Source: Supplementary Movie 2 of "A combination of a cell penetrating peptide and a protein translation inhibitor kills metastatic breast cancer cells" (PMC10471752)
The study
The authors work with a cell-penetrating peptide, NAF-1 44-67, derived from the human NEET protein NAF-1 (CISD2). They compare human breast epithelial cell lines in culture, with and without the peptide and the protein synthesis inhibitor cycloheximide, measuring cell death and describing cell structure and behaviour.

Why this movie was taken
It is one of three movies of untreated cells (MCF-10A, MDA-MB-231 and MDA-MB-157) used to describe each line without peptide or inhibitor. This one shows MDA-MB-231, a human metastatic triple-negative breast cancer line. Single panel, grey transmitted-light view (the methods describe phase contrast), taken on an automated Lionheart FX microscope at 37 °C and 5% CO2. The printed clock runs from 0:00:00 to 19:58:42 (h:min:s). The methods give 5 min intervals for motility imaging; the interval for this file is not stated. Scale bar 100 µm. A red signal appears in the last frame; propidium iodide (a dead-cell dye) is used in other movies, but the legend does not mention it here.

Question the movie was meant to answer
What do untreated MDA-MB-231 cells look like over time, in their movement, cell protrusions and intracellular vesicles?

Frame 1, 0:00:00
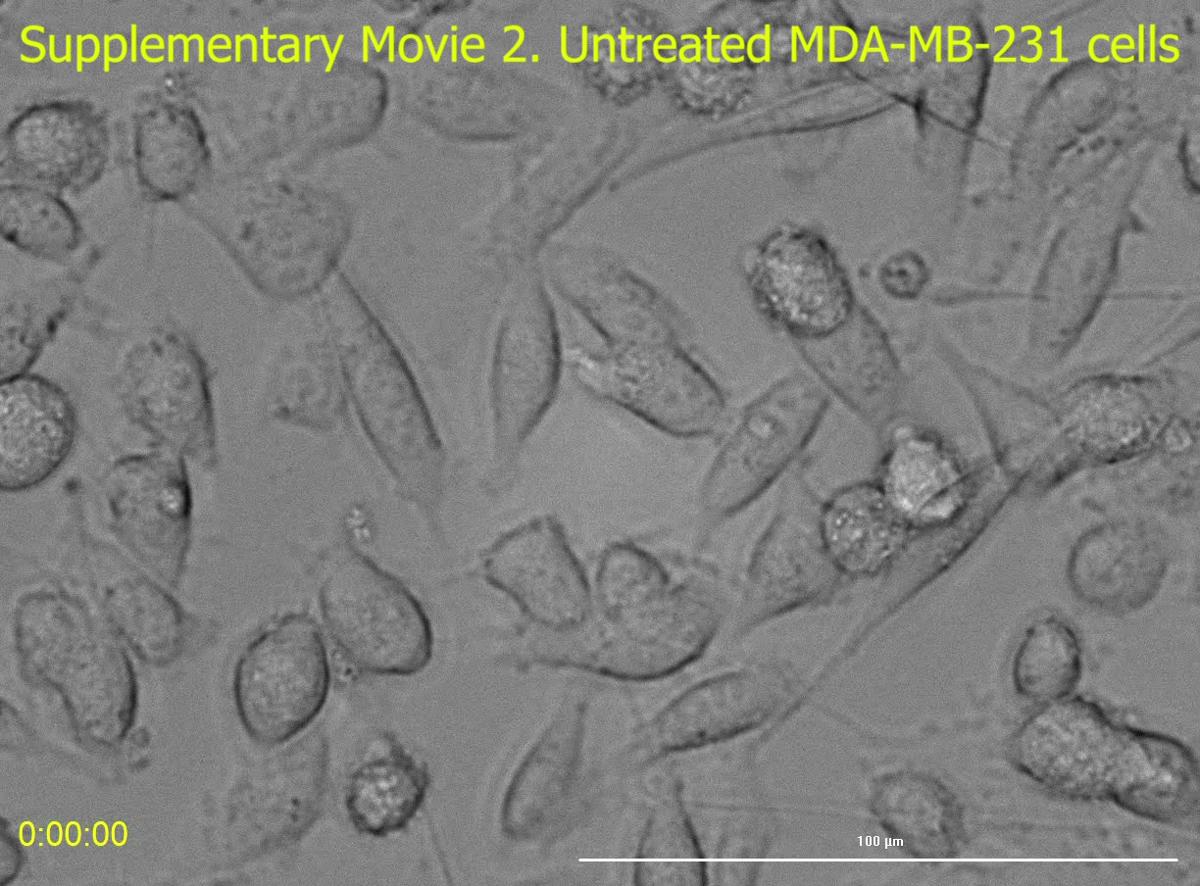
MDA-MB-231 cells are breast cancer cells that have largely given up epithelial organisation. In other work they express vimentin and little E-cadherin, so they form weak junctions and crawl as individuals: actin polymerisation pushes the front out, integrin adhesions grip the substrate, and myosin II pulls the rear in. Endosomes, lysosomes and other vesicles recycle membrane and adhesion receptors as they do so. With no peptide or cycloheximide present, the movie asks how this machinery and the cells' vesicles behave at baseline.

The culture is well populated but has not formed a cohesive sheet; cells touch or overlap without a shared border, and bare substrate remains between them. Many are spindle- or teardrop-shaped, some drawn into processes tens of micrometres long, which suggests polarised adhesion and traction, though one frame cannot separate a leading protrusion from a trailing tail. In the close-up, one teardrop cell tapers to a thin stalk with small refractile bodies at its tip, possibly retraction-fibre remnants or shed vesicles. Cytoplasm is finely granular, with few large vacuoles. Several cells are round and refractile, some with rough surfaces; they could be entering mitosis, weakly attached or dying, and only their later behaviour can tell.

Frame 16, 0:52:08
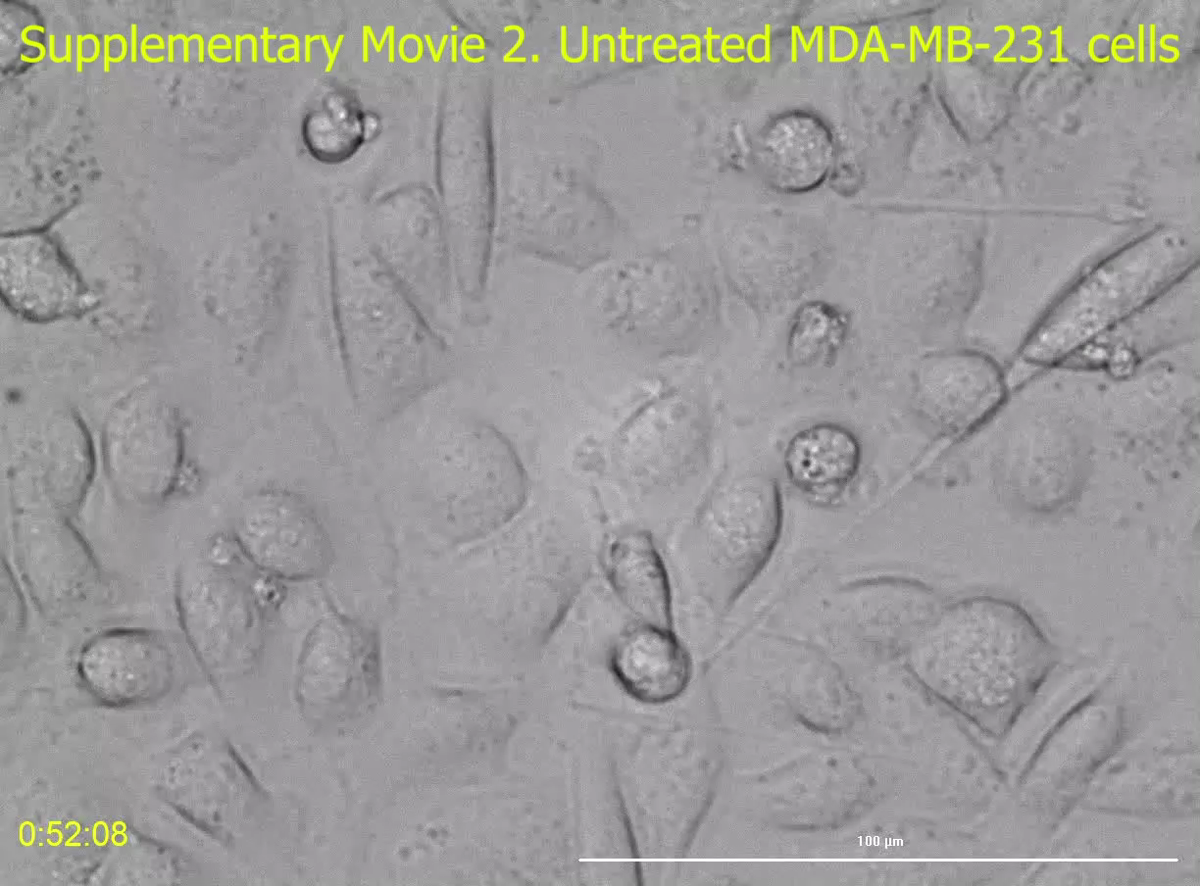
Most of the cells are spreading: they probably push thin lamellae outward by actin polymerisation and build integrin adhesions, while cortical tension falls. The rough round cell near the lower-left group becomes smooth, then teardrop-shaped, and flattens by about 35 min, so its rounding was reversible rather than death. In the lower-right cluster, one granular cell spreads into a broad angular shape and its rounded neighbour elongates. Such a general trend could be recovery from recent plating or handling, though focus and brightness shifts exaggerate the fading of flat cells.

Other cells do the opposite. A spindle cell beside the long thin process shortens and rounds within about 25 min and stays round, which fits mitotic entry or de-adhesion; no division is visible. Of the two refractile cells that lay together beside that process, one becomes small and smooth, then ragged and shrunken, so it is probably dying. Near the spindle at the right, a cell develops large bright vacuoles while its body narrows; their identity cannot be told without a label.

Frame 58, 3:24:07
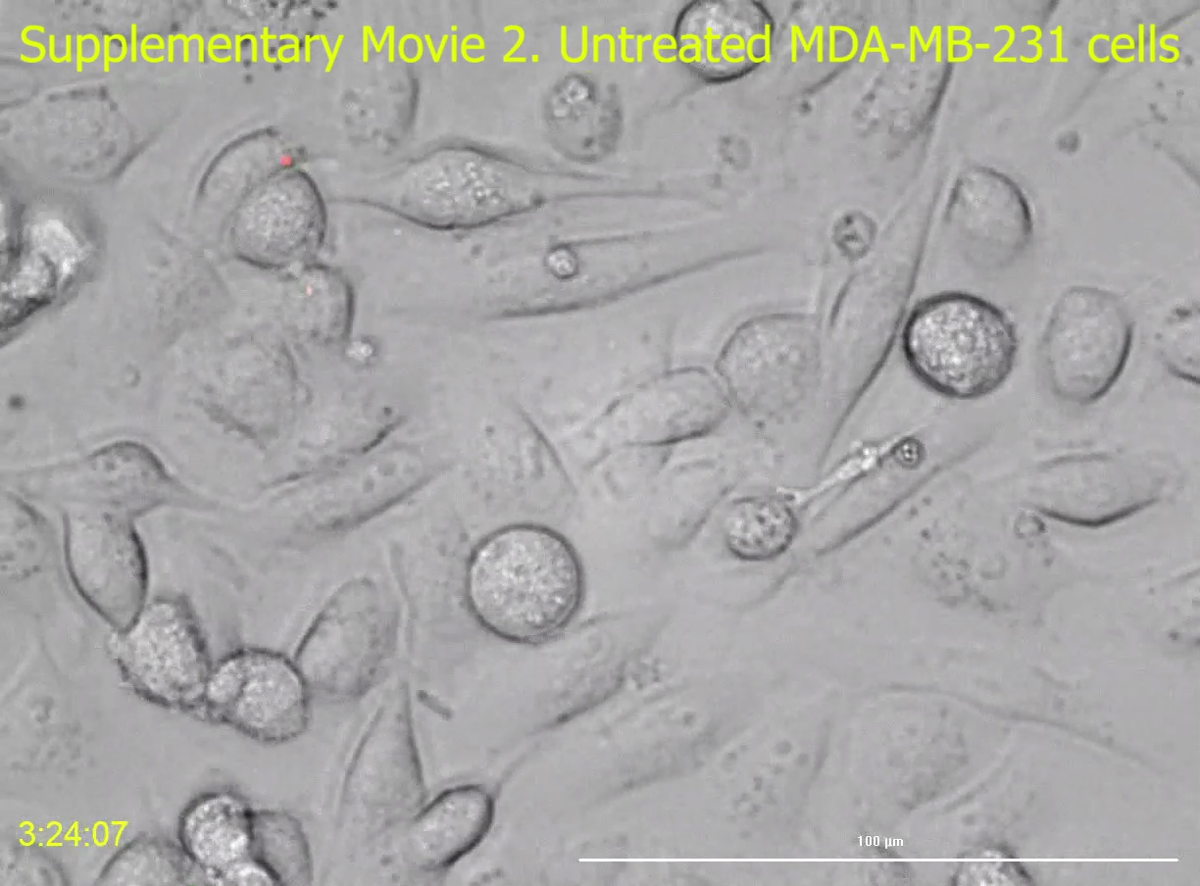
The MDA-MB-231 cells are dividing as well as migrating. The broad, granular cell in the lower-right cluster pulls in its edges and is a smooth sphere about 20 µm wide by 1:05, still tethered by a thin retraction fibre, as adhesions loosen and cortical actomyosin tightens for mitosis. It stays round until 1:22. By 1:26 it is two equal spheres joined by a narrow bridge, so a contractile ring has cleaved it within about four minutes. The daughters bleb from 1:31 to 1:40 and remain paired at 2:18; the third rounded cell beside them is a neighbour. That cell's spreading was therefore temporary, which weakens the idea of a general recovery after plating. A second large sphere, toward the lower left, divides between 2:58 and 3:02 and has two separate, ragged daughters by 3:06.

Not every rounded cell divides: a refractile cell on the right stays mostly round from about 2:10 to 3:24 without cleavage, fitting slow mitosis or poor adhesion. Flat cells change shape and neighbours extensively, and a central spindle extends long processes from both ends, as expected of individual crawling.

Fluorescent puncta lie at cell edges; one about 2 µm wide is carried over 50 µm among the upper-left cells after 2:05. If propidium iodide is present, they are more likely DNA-containing debris than dead nuclei.

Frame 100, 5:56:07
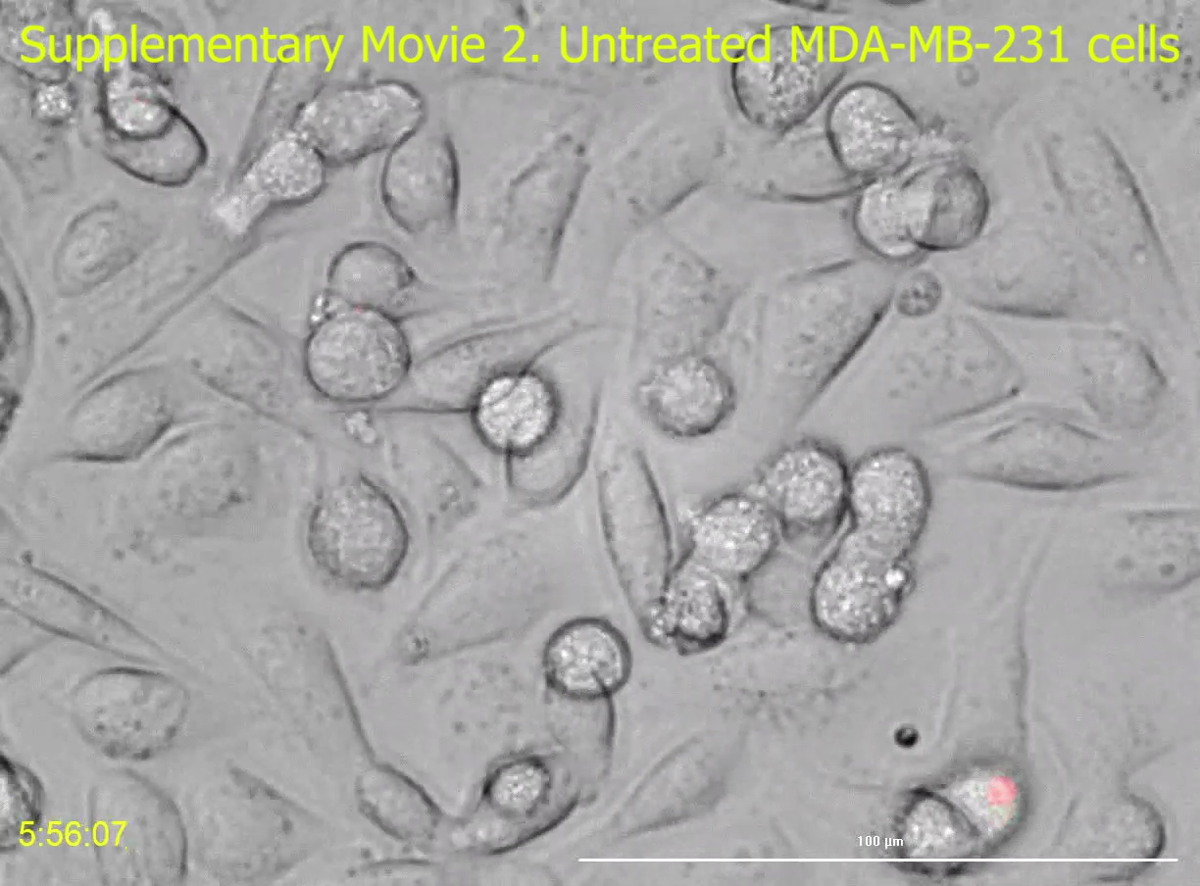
MDA-MB-231 cells are now dividing often: at least five can be followed through cleavage in these two and a half hours. Each is a large smooth sphere, about 17 to 21 µm wide, that becomes two lobes or a bridged pair within one or two recording intervals. One left of centre elongates at 3:37 and is two cells by 3:41; one at upper left splits at 4:11 to 4:16; the refractile sphere at right, round for two hours, is two-lobed at 4:20; another at upper left is dumbbell-shaped at 5:38. Near the centre, a broad, flat cell draws in its edges by 3:50, is a sphere at 4:16, two-lobed at 4:42 and two cells at 4:46. That order and pace fit mitotic rounding followed by cleavage, in which a contractile actomyosin ring pinches the cell between the separated chromosomes.

Just to its right, another sphere shows a straight bar across its middle from 4:59 to 5:12, probably chromosomes aligned on a metaphase plate, because smaller cells replace it by 5:17. Several daughters stay rounded, bleb and cluster; crowding there leaves the parentage of the joined pair at 5:56 uncertain. Neighbouring flat cells keep changing shape and position.

A fluorescent body about 5 µm across persists from about 5:00 beside rounded cells at the lower right. If propidium iodide is present, it is more likely a condensed nucleus in a dying cell than the earlier puncta were.

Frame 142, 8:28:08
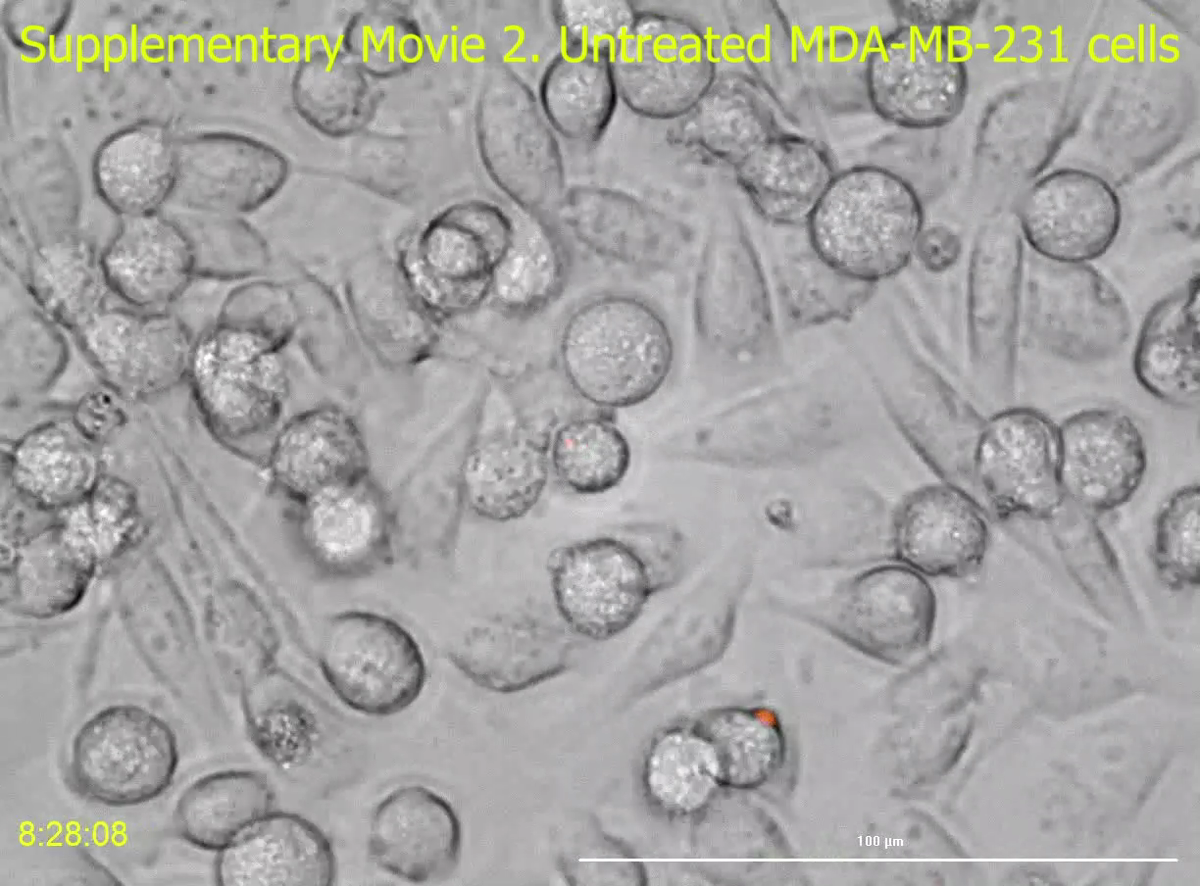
More MDA-MB-231 cells have released their flat grip and become spheres: roughly twenty-odd rounded or refractile cells are in view at 5:56 and nearly forty at 8:28, some of which may have drifted in. Some are mitotic. A sphere about 19 µm wide left of centre is round at 6:35, two-lobed at 6:39 and a pair joined by a thin bridge at 6:43; another, above centre, becomes two ragged cells between 7:18 and 7:23. Mitosis alone is unlikely to round so many in an unsynchronised culture, so many others are probably just weakly attached, with adhesions loosened and cortical actomyosin tension dominating. Several lie over flat neighbours, whose edges show through as lines crossing them, so a bar across a sphere marks a metaphase plate only when cleavage follows. The joined central pair draws together by 6:22 rather than spreading, so it is not proven to be daughters.

Flat cells still crawl. One spindle cell stretches a long process to a small, nearly stationary granular body at 6:22, and that process is gone by 6:48.

From 7:14 fluorescence stays with one small rounded cell, shrinking to a peripheral spot while the cell stays intact; a second fluorescent body rides a rounded cell in from the lower edge after 7:23. If propidium iodide is present, this fits attached or engulfed debris better than a dead nucleus.

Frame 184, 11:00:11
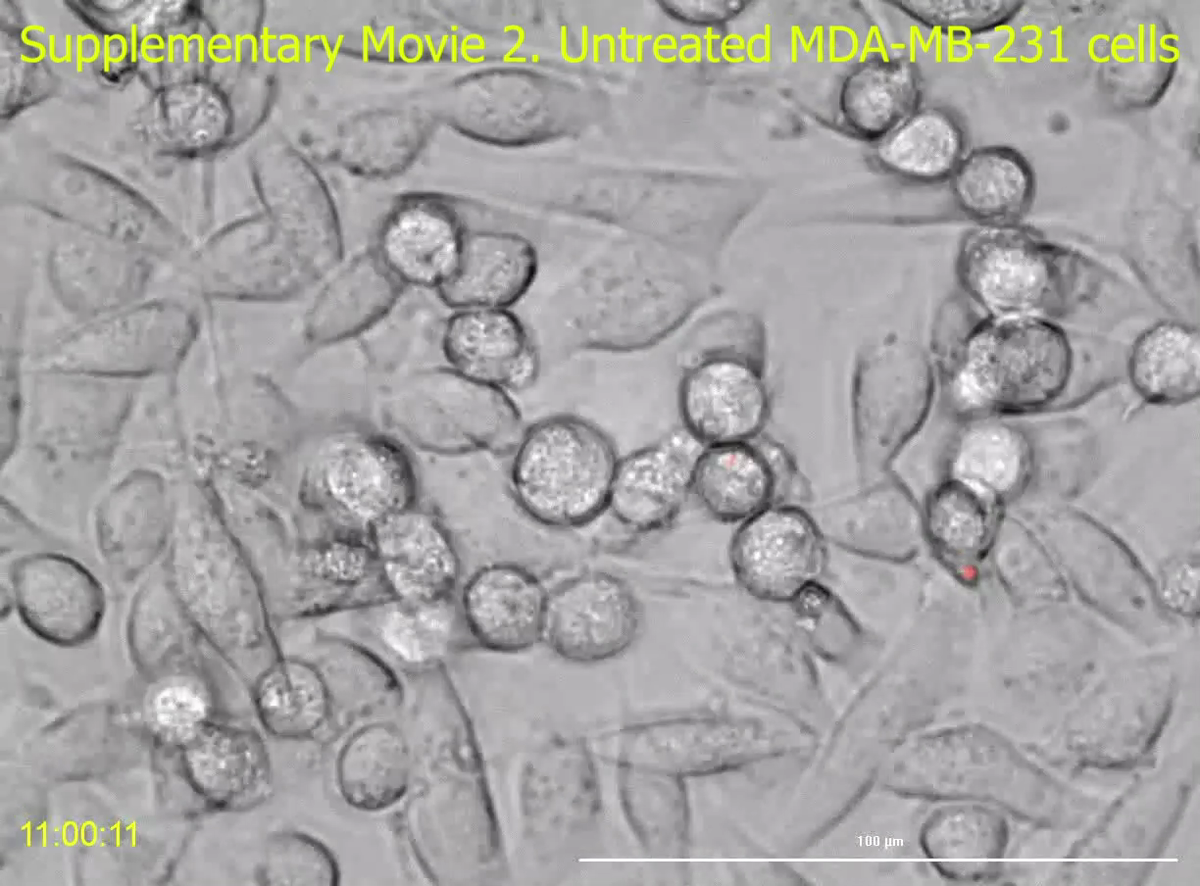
Rounded MDA-MB-231 cells are now sticking to one another and moving as strings, so that by 11:00 about eight form a near-continuous column on the right and others form chains in the centre. Weak substrate adhesion combined with residual cell-cell contact would produce this. The bright sphere and its partner carrying the fluorescent body travel nearly 60 µm in the first 80 minutes without visible lamellae, so they are probably being carried by fluid or by crawling cells beneath. Flat cells keep changing shape among them.

Division continues too. An isolated smooth sphere about 19 µm wide at lower right stays round from 9:20 to 9:55, is two equal touching cells at 9:59, and the pair then flattens out.

The fluorescent body sits clear of its partner's edge at 9:46 and 10:34, yet keeps pace with it, which favours tethered external debris over engulfed material. Another rounded cell similarly tows small refractile bodies.

One cell notches around a granular body at 8:54 and is crescent-shaped around it by 9:20. This could be an attempted engulfment, but a similar body lies beside a flattened cell at 9:46, so simple overlap remains possible.

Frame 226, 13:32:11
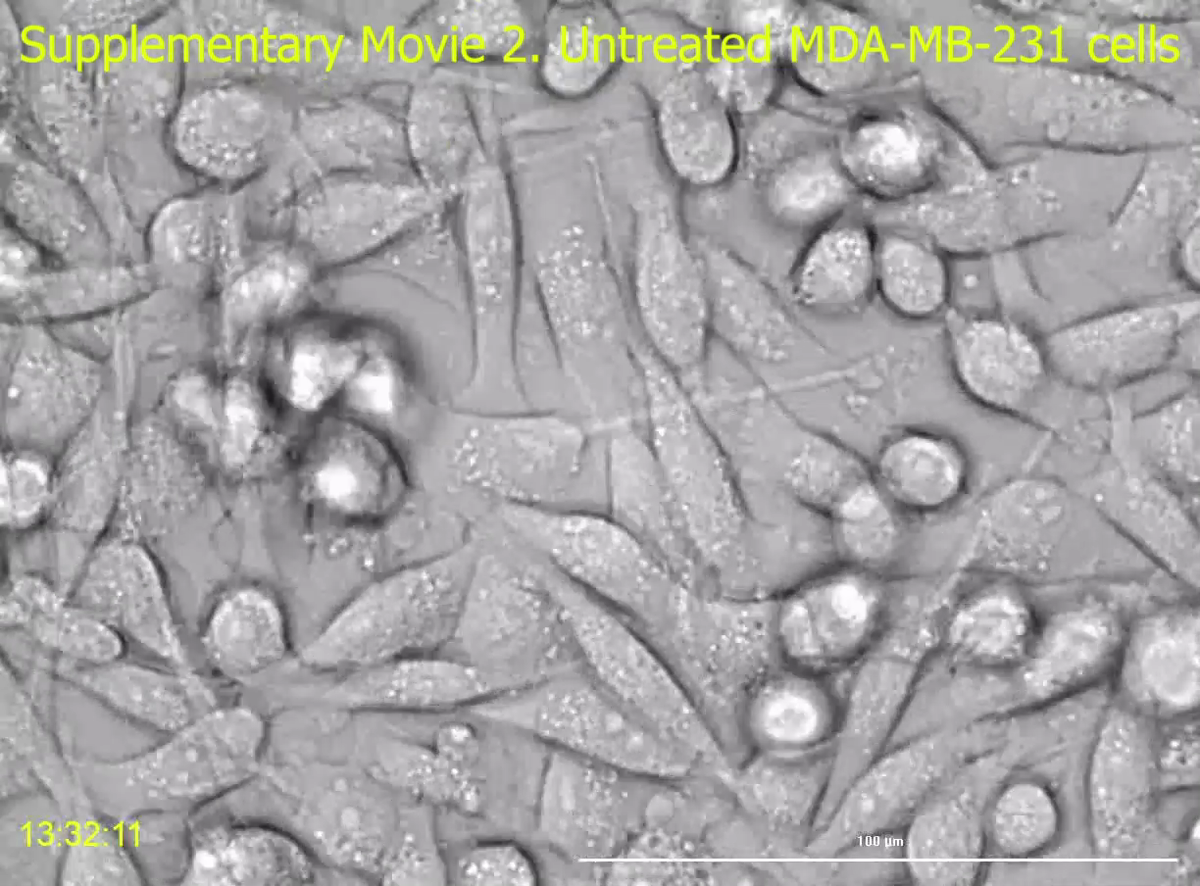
The MDA-MB-231 culture now reads as two populations: a crawling, adherent layer and weakly attached rounded cells gathering above it. Focus settles on the adherent layer at 12:18, 13:06 and 13:32, showing polarised spindles with tapering tails, which fits continuing integrin-based traction. Rounded cells blur at the same moments, so they sit higher. The upper focal plane in turn hides flat cells, so rounded cells look more dominant there than they are.

The spindles hold many bright granules around a micrometre across, often near the nucleus, probably endosomes, lysosomes or lipid droplets. They fade at 12:44 and return with focus, so they are a baseline feature, not a new response.

Rounded cells trade their strings for compact clusters: the right-hand column loosens by 11:52, and about eight cells are bunched at upper left by 12:44. Weak cell-cell adhesion plus drift would do this.

The fluorescent body has no rounded partner beside it by 11:26 and reaches the field edge by 12:18, supporting loosely attached debris.

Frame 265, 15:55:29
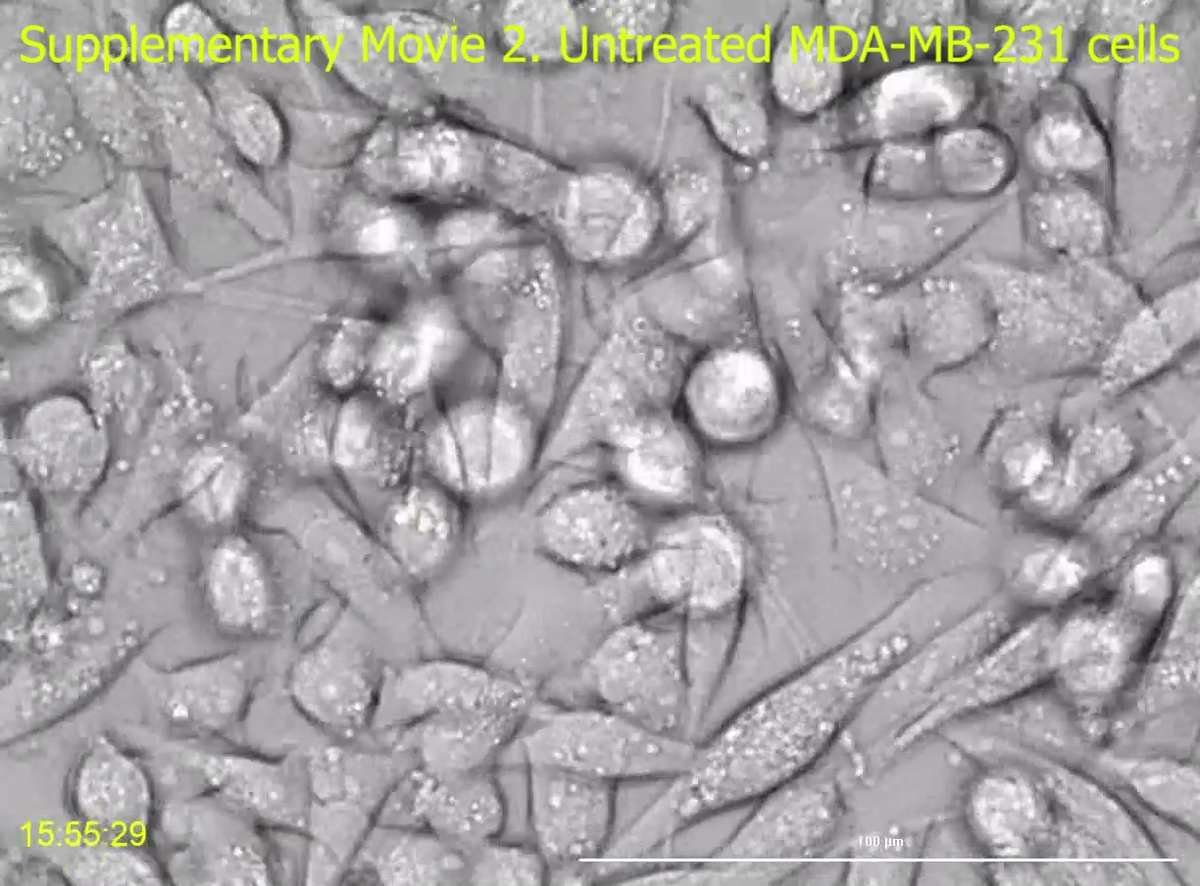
The rounded MDA-MB-231 cells stay intact above the crawling layer, which argues against widespread death. When focus rises to them at 14:20 and 15:34, most are complete granular spheres, about 14 to 24 µm across, while the spindles below blur. Cortical actomyosin tension without firm integrin adhesion probably keeps them round. The upper cluster persists but rearranges, from about six touching cells at 14:20 to a chain of eight or more by 15:34, again suggesting weak cell-cell contacts.

One rough-edged cell at lower left at 14:20 may be the blebbed one near the centre at 15:34. If so, it keeps its bulk for over an hour, favouring non-lethal blebbing over rapid apoptosis.

At 15:55 two equal cells at the upper right meet along a straight interface, possibly new daughters, though I see no cleavage. At lower right, a broad, flat cell packed with bright vesicles at 15:20 probably draws in its sides by 15:38 and is a long spindle at 15:55, polarising with its load aboard. Some of its vesicles are about 2 µm wide; other cells hold fewer, so vesicle load differs between cells even without treatment.

